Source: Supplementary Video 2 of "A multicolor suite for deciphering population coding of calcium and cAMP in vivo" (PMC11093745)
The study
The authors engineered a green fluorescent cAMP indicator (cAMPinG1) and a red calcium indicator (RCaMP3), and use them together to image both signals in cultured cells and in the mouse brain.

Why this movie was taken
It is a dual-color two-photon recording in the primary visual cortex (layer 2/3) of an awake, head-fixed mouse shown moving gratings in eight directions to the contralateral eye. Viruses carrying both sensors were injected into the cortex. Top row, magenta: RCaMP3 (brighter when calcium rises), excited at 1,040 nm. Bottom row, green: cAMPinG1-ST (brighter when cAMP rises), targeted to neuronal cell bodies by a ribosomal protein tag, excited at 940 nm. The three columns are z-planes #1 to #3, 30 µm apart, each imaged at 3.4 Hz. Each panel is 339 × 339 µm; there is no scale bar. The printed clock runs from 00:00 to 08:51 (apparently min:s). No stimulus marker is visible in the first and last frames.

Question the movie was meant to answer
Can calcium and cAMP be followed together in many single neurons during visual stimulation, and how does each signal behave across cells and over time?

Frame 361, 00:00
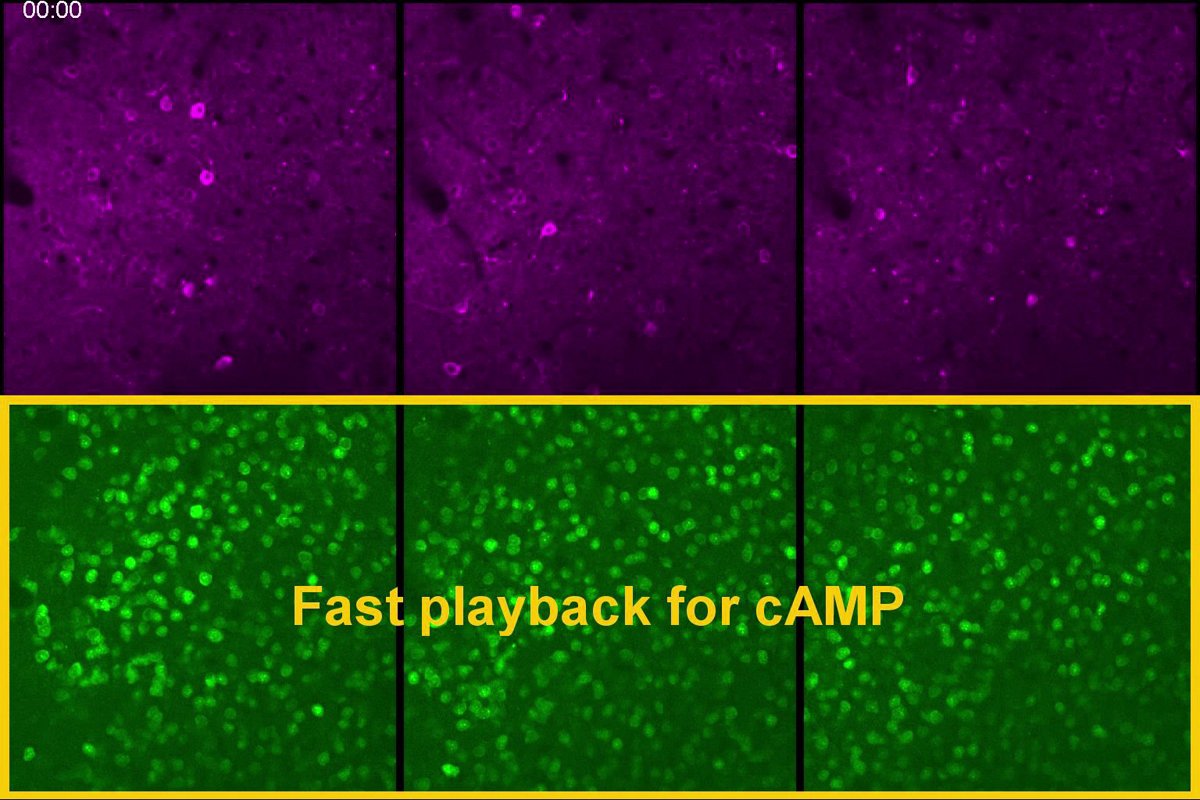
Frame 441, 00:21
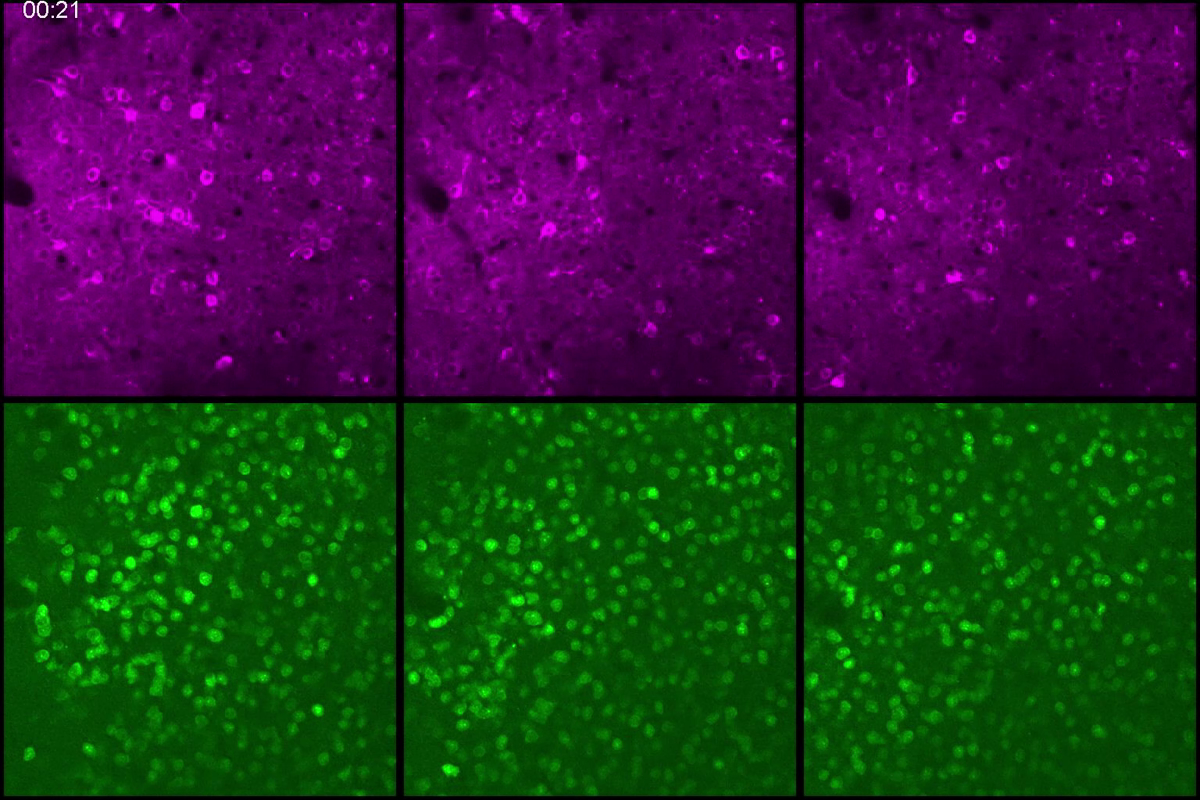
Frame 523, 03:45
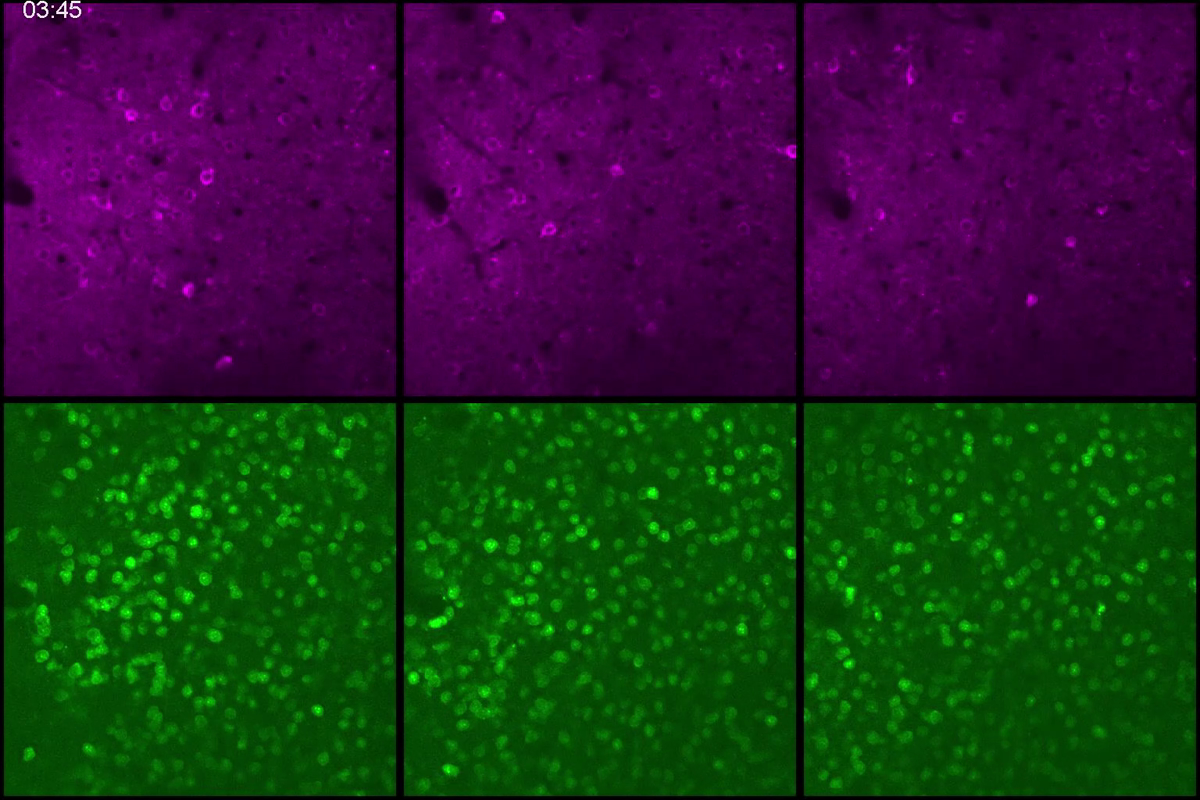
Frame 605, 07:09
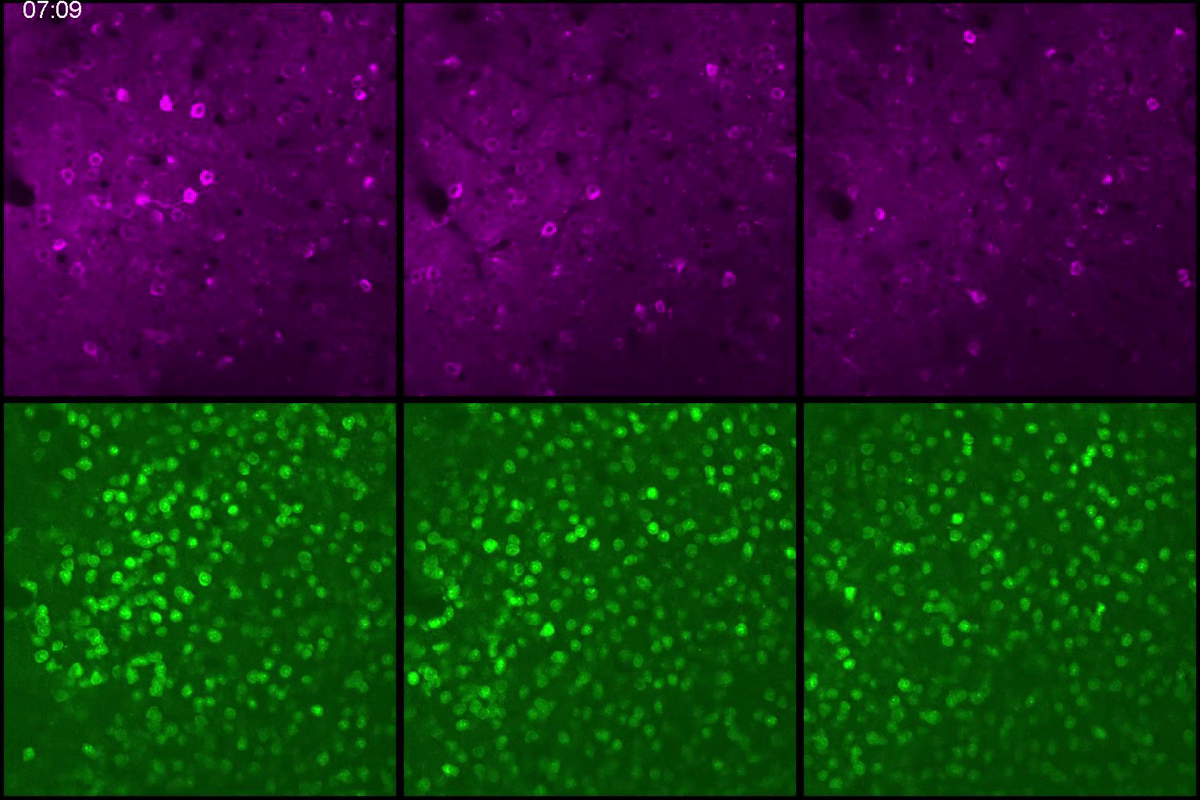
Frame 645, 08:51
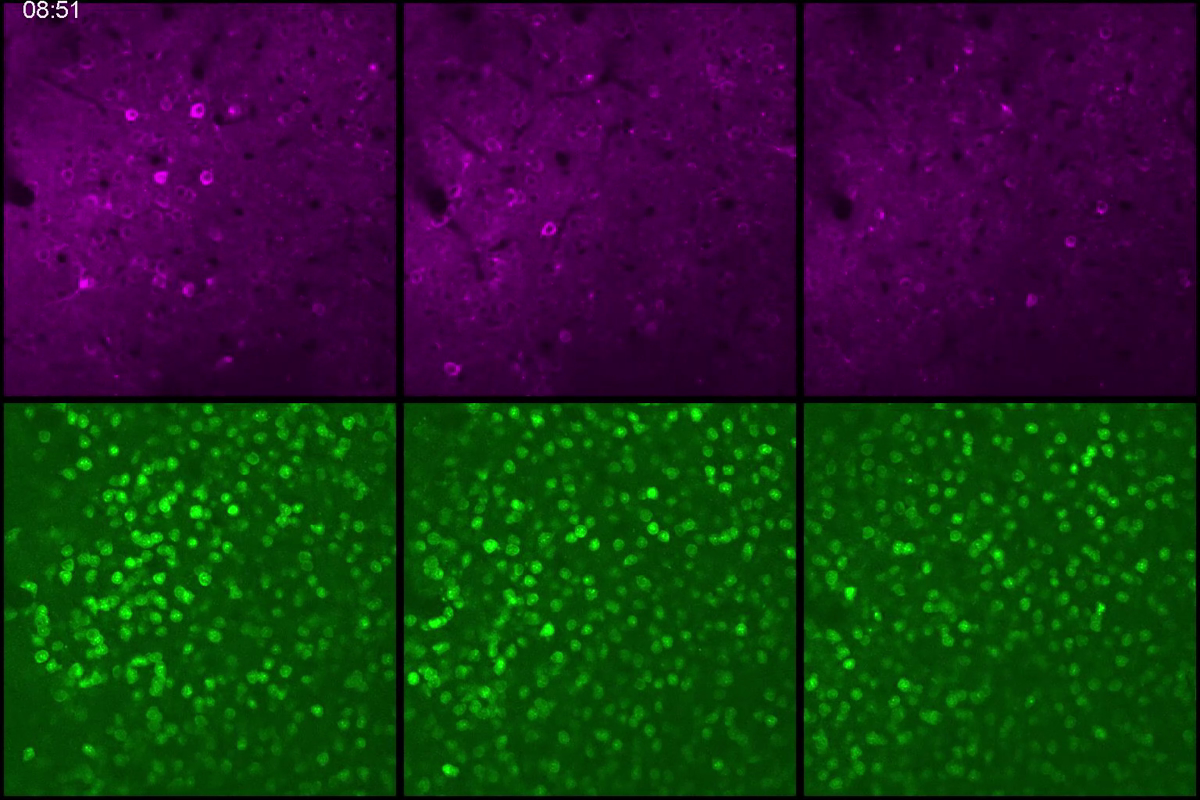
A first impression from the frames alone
A landmark neuron changes from a filled teardrop to an open ring, suggesting an axial shift during the global cAMP fall. Seen: when calcium-bright at 00:02–00:04 and again in the fast pass at 00:21 and 01:09, this soma is a filled teardrop with a process. At 03:45, 05:45, 07:09, 08:00 and 08:51 it is comparably bright but a crisp ring around a dark nucleus, with little process. Inference: the plane probably moved by a few µm from the edge of the soma to its middle between about 01:09 and 03:45. That window contains the 01:30–02:40 dimming of nearly all cAMPinG1-ST somata, so focus drift is a concrete rival to a neuromodulator there. The ring shape is still there at 05:45, 07:09 and 08:51, so the later cAMP rise does not look like a return to the first plane. Alternative: very high calcium or display saturation fills the early profile.

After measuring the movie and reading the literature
Slow focus drift, but after the cAMP fall
In this one recording a landmark neuron comes to look like an open ring partly because the imaging depth seems to have crept by about 2 micrometres, but the creep began after the cAMP dimming was complete and does not explain it.

What cannot be tested comes first: there is no reference stack, no cAMP-independent green marker and no behaviour trace, so that the drift is axial, its size and its cause are inferred from one recording.

The question is whether a drop in cAMP signal across visual-cortex neurons could be a focus problem, because one landmark neuron turned from a filled teardrop into an open ring. The listed frames show this, but the full sequence shows the cell filling again at 03:59, 06:09 and partly at 06:49. Very bright calcium fills the profile on a display that stops near 240. At matched brightness the nucleus still opens, from nucleus/rim 0.62 to 0.12, so brightness is not the whole story.

The rest is field-wide. Between 100-190 and 435-530 s, 25 of 45 red profiles change their nuclear outline, 11 opening and 14 filling, against 15 of 65 and 7 of 49 in controls. Green pattern and dark red structures shift together in 3 of 3 planes, with a step at 420-450 s. I infer an axial creep of about 2-2.5 µm.

Timing separates it from cAMP. Between about 105 and 150 s, 635 of 651 somata dim, median 5.4%. Across that fall the green pattern correlates at 0.986-0.990, against 0.990-0.992 without a fall. Soma width changes by over 5% in 34 of 651 cells, exactly as in the control, but in 234 of 651 during later drift. Of 263 cells that brighten with later drift, 255 dim in the fall. Green drift begins at 185-195 s and dark red structures move only after 205-230 s.

Some measurements lean the other way. The fall correlates weakly with later drift (0.25, R2 0.05); drift losers dim by 7.1% and gainers by 4.6%, so a small focus share is possible. An all-pixel red index rose during the fall (0.26-0.31) and partly returned; restricted to dark structures it stayed at or below 0.07.

The paper reports such a fall, and its cAMP-insensitive mutant lacks it in other mice. Haemodynamic occlusion is not excluded here. I found no account of z-drift in the text or supplements. Published work already warns of it. The brightening at about 07:00-07:30, up in 464 of 651 cells, coincides with the largest drift step and should not be read as cAMP alone.

Verdict: an ordinary imaging drift, wrongly placed on the cAMP fall.

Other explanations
1. Focus drift causes the fall. For: the 01:09-03:45 window contains the fall; weak correlation with later drift (0.25). Against: green correlation 0.986-0.990 against control 0.990-0.992; width changes 34/651 in both; 635 of 651 down, including 255 of 263 cells that gain with drift; dark red structures unmoved. As main cause 4%.

2. Landmark shape depends only on calcium brightness or saturation. For: filled again at 03:59, 06:09 and 06:49 without a matching pattern jump; display stops near 240. Against: at matched brightness nucleus/rim falls from 0.62 to 0.12. Sole cause 5%; contributor 95%.

3. Real change of shape or nuclear exclusion in this cell. For: nothing specific. Against: field-wide change in 3 of 3 planes, and 14 other profiles fill while 11 open. 2%.

4. Lateral shift or registration only. For: 0.5 px shift in parallel. Against: 0.4 µm is small, and profiles and a vessel appear or fade rather than slide. 5%. A tilt or tissue deformation is not separated from pure z-shift.

5. Haemodynamic occlusion causes the fall. For: about 1% GFP changes published in V1 (PMC12119086). Against: the fall here is larger, and the cAMP-dead mutant lacks the late dip in other mice. Not excluded here: 15% as main cause.

6. Bleaching. Against: signal recovers at 335-370 s (+3.9%) and passes baseline after 430 s. Under 2%.

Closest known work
Nearest: PMC7318612 (opened, passages). Same: z-motion alters fluorescence in awake mouse V1; says most two-photon studies do not correct it, as somata about 10 µm across change relatively little over a few µm. Differs: locomotion-linked movement at synapses with a vessel reference stack. What is left: only that this movie has a minutes-long creep after its cAMP fall, a quality-control note.
- PMC12119086 (opened, passages): about 1% GFP changes from vessel dilation with locomotion, and responses to gratings. Differs: no cAMP sensor.
- PMC9468011 (opened, passages): G-Flamp1 in M1 during running with a mutant control. Differs: no global fall.
- PMC11093745 (source, opened): the global fall and the mutant control.

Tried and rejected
- One-way switch of the landmark at 01:09-03:45: it fills again at 03:59, 06:09, 06:49.
- Brightness alone: matched-brightness comparison.
- Brief z excursions behind the refilling: index barely moves at 239 and 369 s; a small blip (0.63 to 0.57) at 409 s leaves that one open.
- Fall caused by drift: checks.
- My first pattern index used a template spanning the fall and so was biased towards zero there; repeated with disjoint templates, same result.
- All-pixel red index: contaminated by calcium activity; replaced by dark structures.
- z from neighbouring planes: 30 µm spacing too coarse; simulation used as a rough scale.
- Video 1 as control: thirds correlate 0.87-0.93, uninformative.
- A check failed on memory; rerun as a check.

